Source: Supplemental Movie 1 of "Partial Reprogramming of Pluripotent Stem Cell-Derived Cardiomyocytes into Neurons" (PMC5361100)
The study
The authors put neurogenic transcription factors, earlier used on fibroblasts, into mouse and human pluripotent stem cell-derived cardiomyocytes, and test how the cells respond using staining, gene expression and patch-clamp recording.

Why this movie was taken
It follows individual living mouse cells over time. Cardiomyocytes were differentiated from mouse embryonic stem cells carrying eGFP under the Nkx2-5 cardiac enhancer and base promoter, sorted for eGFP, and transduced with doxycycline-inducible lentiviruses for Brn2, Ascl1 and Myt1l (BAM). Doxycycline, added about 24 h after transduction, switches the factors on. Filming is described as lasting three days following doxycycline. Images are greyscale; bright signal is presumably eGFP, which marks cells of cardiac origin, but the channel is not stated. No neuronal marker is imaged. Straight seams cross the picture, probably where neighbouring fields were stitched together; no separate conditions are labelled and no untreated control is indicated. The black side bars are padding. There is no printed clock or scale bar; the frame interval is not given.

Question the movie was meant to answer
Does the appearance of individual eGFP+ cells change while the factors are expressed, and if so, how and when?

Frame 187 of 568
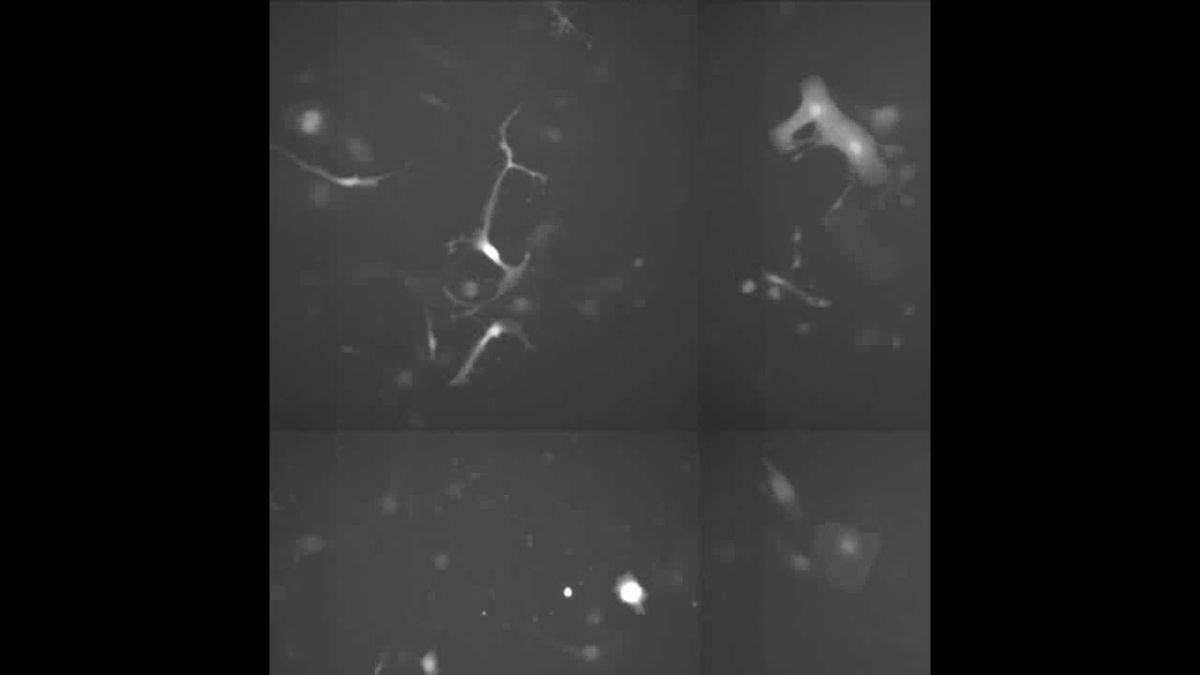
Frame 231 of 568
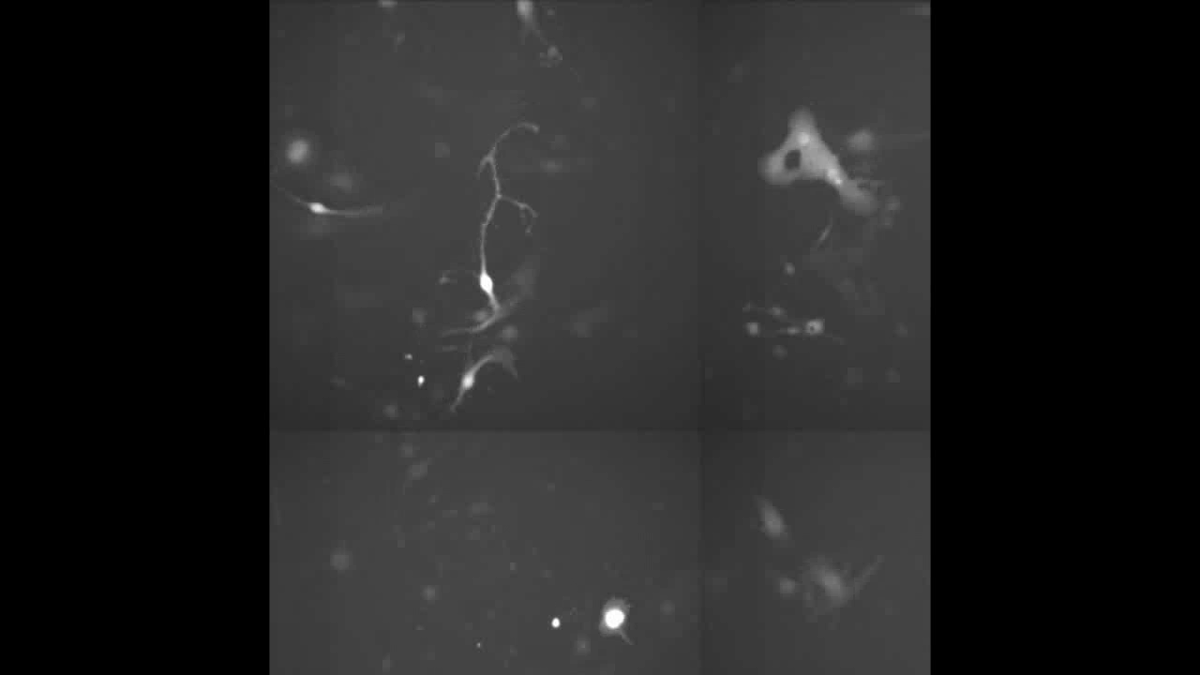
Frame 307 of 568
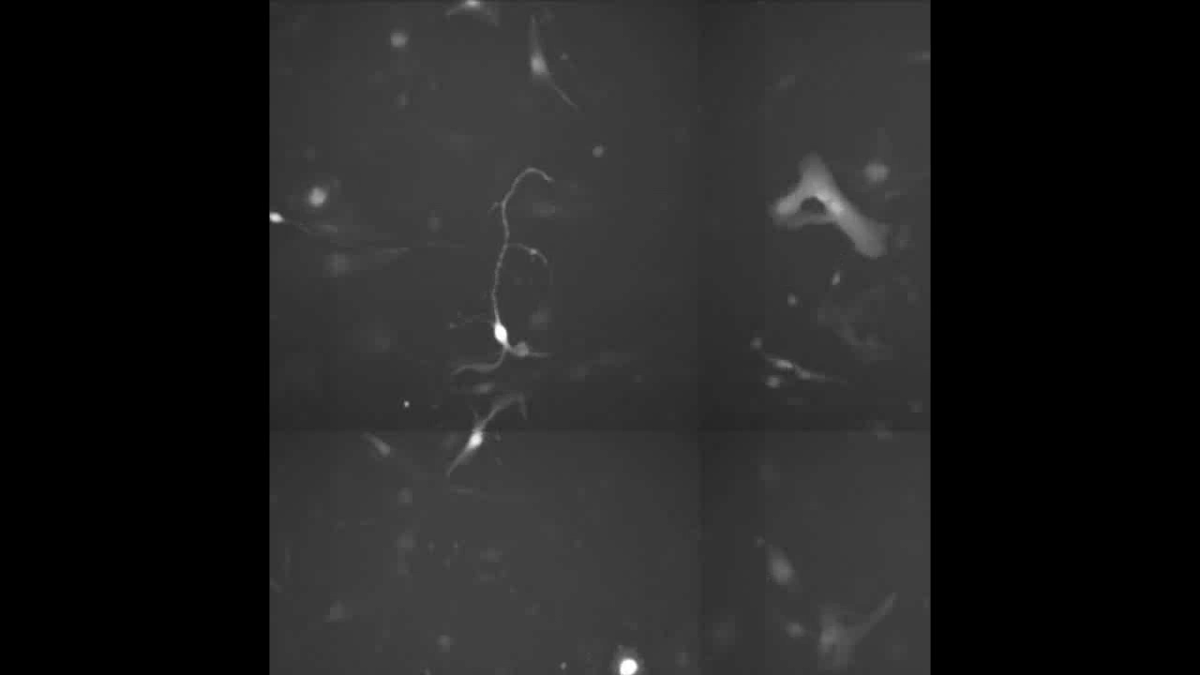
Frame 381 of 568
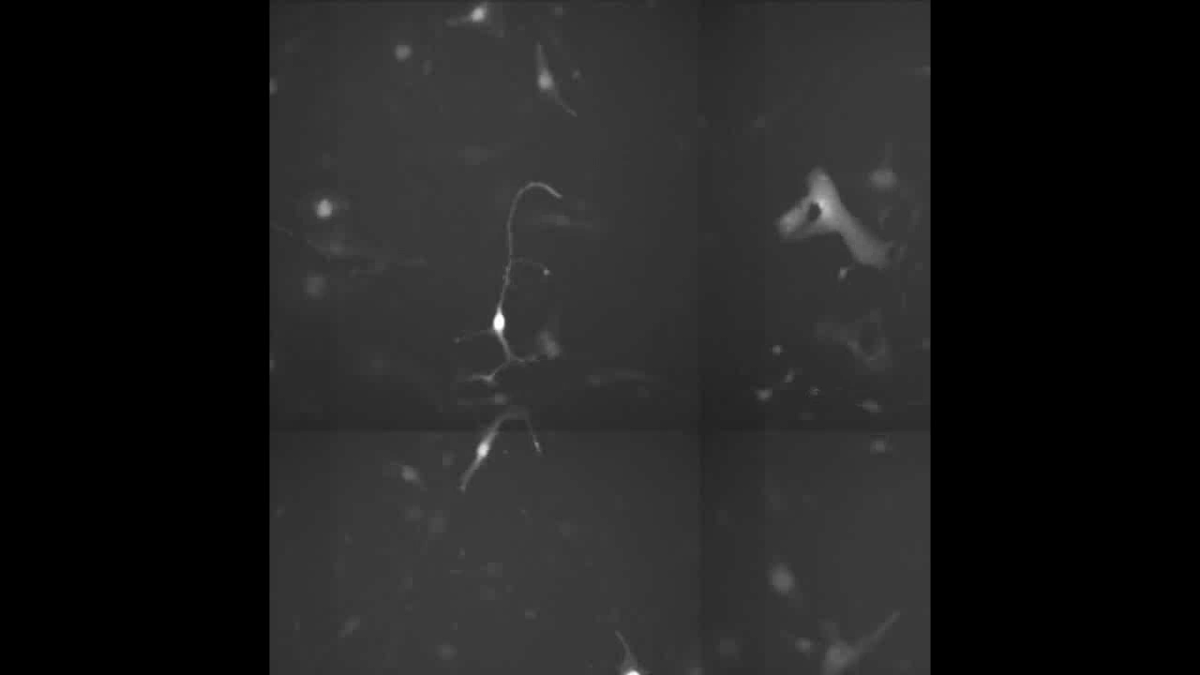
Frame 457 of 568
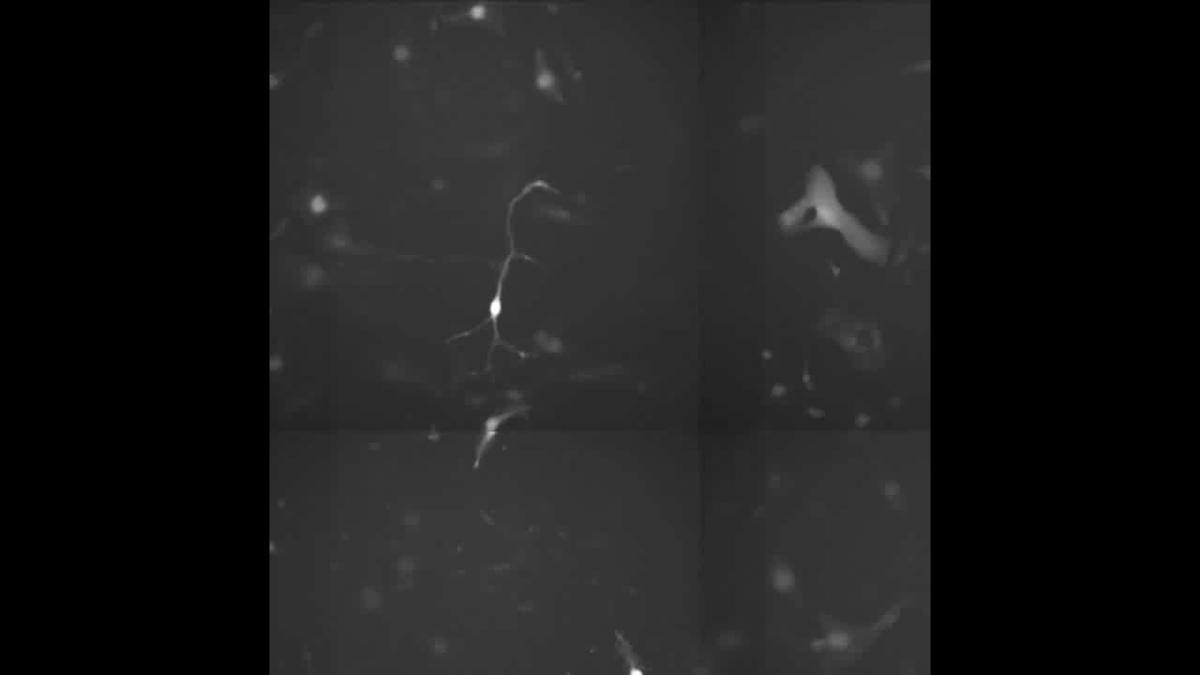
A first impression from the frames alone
Cell body shuttles repeatedly along its own persistent process. Seen: the body leaves its upper patch and descends to the fork (129-187). It then makes repeated up-and-down trips (high near 274, 339-355 and partly 452; low near 307 and 403-419) while the upper process stays in place. Known: migrating neurons move the nucleus along a leading process, but usually with net direction. Inference: the process and body traction are uncoupled, as if the cell can build a neurite-like shaft but cannot anchor its soma or choose one leading end. Ordinary traction switching could also do this.

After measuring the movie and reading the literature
Cell body slides back and forth, then slows
In one well-seen heart-derived cell being pushed towards a nerve-cell identity, the cell body reverses direction seven times along its own standing process and then nearly stops; two of three other followable cells also reverse, but nothing here shows that the conversion causes it.

Missing tests come first: the movie has no uninduced cell with a process and no nuclear or cytoskeletal label. It can show what moved, not why.

The observation itself holds for the cell named. A flat eGFP+ cell draws into a compact body on a branched shaft, and the body then travels up and down that shaft. The film is sparser than it looks: 568 frames hold about 39 distinct images, about 2 h apart if filming lasted three days. The field drifts about 133 px; I corrected this from regions away from the cell.

After correction the body runs between y = 135 and 228 with seven turns between frames 184 and 409, covering 543 px for a net 43 px. The upper bend of the process is uncorrelated with it (r = 0.03), and the branch point does not follow it (slope -0.06). At frame 364 the body sits at the branch point; at 409 it is 97 px below. Soma and process are therefore uncoupled here. The process is not wholly fixed: its tip grows until about frame 229 and its lower branches keep changing.

Among four process-bearing cells that could be followed, three reverse by more than 20 px: seven, three and three turns. The fourth does not. Only the main cell shows all parts of the claim. A fixed process is weakly supported in the left cell and not established in the lower one, whose limb shifts and later shortens. The main and lower cells are not in step.

The first reader's interpretation is partly right. The main soma slows to 3.3 px per image over the last seven images, against 20.7 before, so 'cannot anchor' is too strong. Parking is seen in that cell alone; the lower cell still moves late.

The likeliest explanation is soma translocation with repeated polarity reversal in a cell attached at both ends. Schwann cells, the nearest case I opened, reverse spontaneously and when the front-rear myosin II balance is inverted. Cortical interneurons and retinal neurons also reverse, and nuclei wander in stem cells under neural induction. What is left as new is seven reversals on one lasting branched shaft in a cardiomyocyte-derived cell. I found no such report in induced neurons, by title and abstract search only.

The paper does not mention it. Fig. 2A 'Cell 3' is apparently this cell, and both its day-2 and day-3 stills catch the soma low on the shaft. I rate it a new case of a known kind. Uninduced controls, a nuclear label and faster imaging would decide whether conversion matters.

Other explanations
1. Drift, stitching or focus: about 2%. Body and branch point lie in the same images; three drift windows agree.
2. Whole-cell crawling with the process redrawn: about 3% for the main cell after frame 229 (apex and twig persist). Not excluded for the lower cell, whose limb shifts.
3. Swapped or foreign bodies: about 3%. One bright body per image, but 50-px jumps are undersampled.
4. Ordinary exploration unrelated to reprogramming: not separable from the best explanation, because no uninduced process-bearing cell is shown. The flat two-nucleus cell in the movie shows no obvious shuttling, but has no such process and was not tracked. The Fig. 2A untreated cell stays flat, although its nuclear spot ends nearer one edge.
5. Regular oscillator: about 10%. Step autocorrelation +0.34 at lag 1 (shuffle p = 0.03), -0.48 at lag 3; low points 4, 5, 6 images apart. One cell with seven turns cannot show a period, and confined motion also gives negative lags.
6. Light damage or ill health: about 7%. The cell survives with fine processes; health not assayed.

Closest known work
Nearest: PMC3522601 (opened). Schwann cell nuclei move along a long process for over 100 um, cells reverse spontaneously, 12.5-14.3% of control cells reverse soma translocation, and blocking myosin II in front makes the old tail the new front. Same: soma travel and reversal along a bipolar process. Left as new: seven reversals on one persistent branched shaft in a cardiomyocyte-derived cell under BAM.
PMC11412908 (opened): cortical interneurons show frequent, very short polarity reversals; active PAK3 makes them frequent and long with confined paths. Differs: native neurons, not one fixed shaft.
PMC10695954 (opened): reversal through a new process at the soma while the old one retracts.
PMC4529032 (opened): zebrafish retinal inhibitory neurons migrate one way and later reverse, in vivo.
PMC10848534 (opened): nuclei wander inside mesenchymal stem cells during neural induction; closest in setting, but round cells.
PMC8187441 (opened): nuclear remodelling in neural conversion. PMC7118143 (opened): iPSC neuron direction follows soma axis. PMC3062553 (opened): no match for reversal terms.
Searches on induced neurons gave no report of soma shuttling; titles and abstracts only.

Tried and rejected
An automatic frame-by-frame tracker lost the cell at the jumps between distinct images; replaced by hand-seeded centroids, one frame per distinct image. The first script ran out of memory. My first draft said the left cell reverses twice and that both neighbours 'do the same' along a standing process; the check gave three turns and did not establish a fixed process in the lower cell, so both were corrected. The round object (median step 1.6 px) controls for tracking only. Tested and rejected for the main cell: drift and process moving with the body. Shared movement with the lower cell was also rejected; a clear period was not shown.

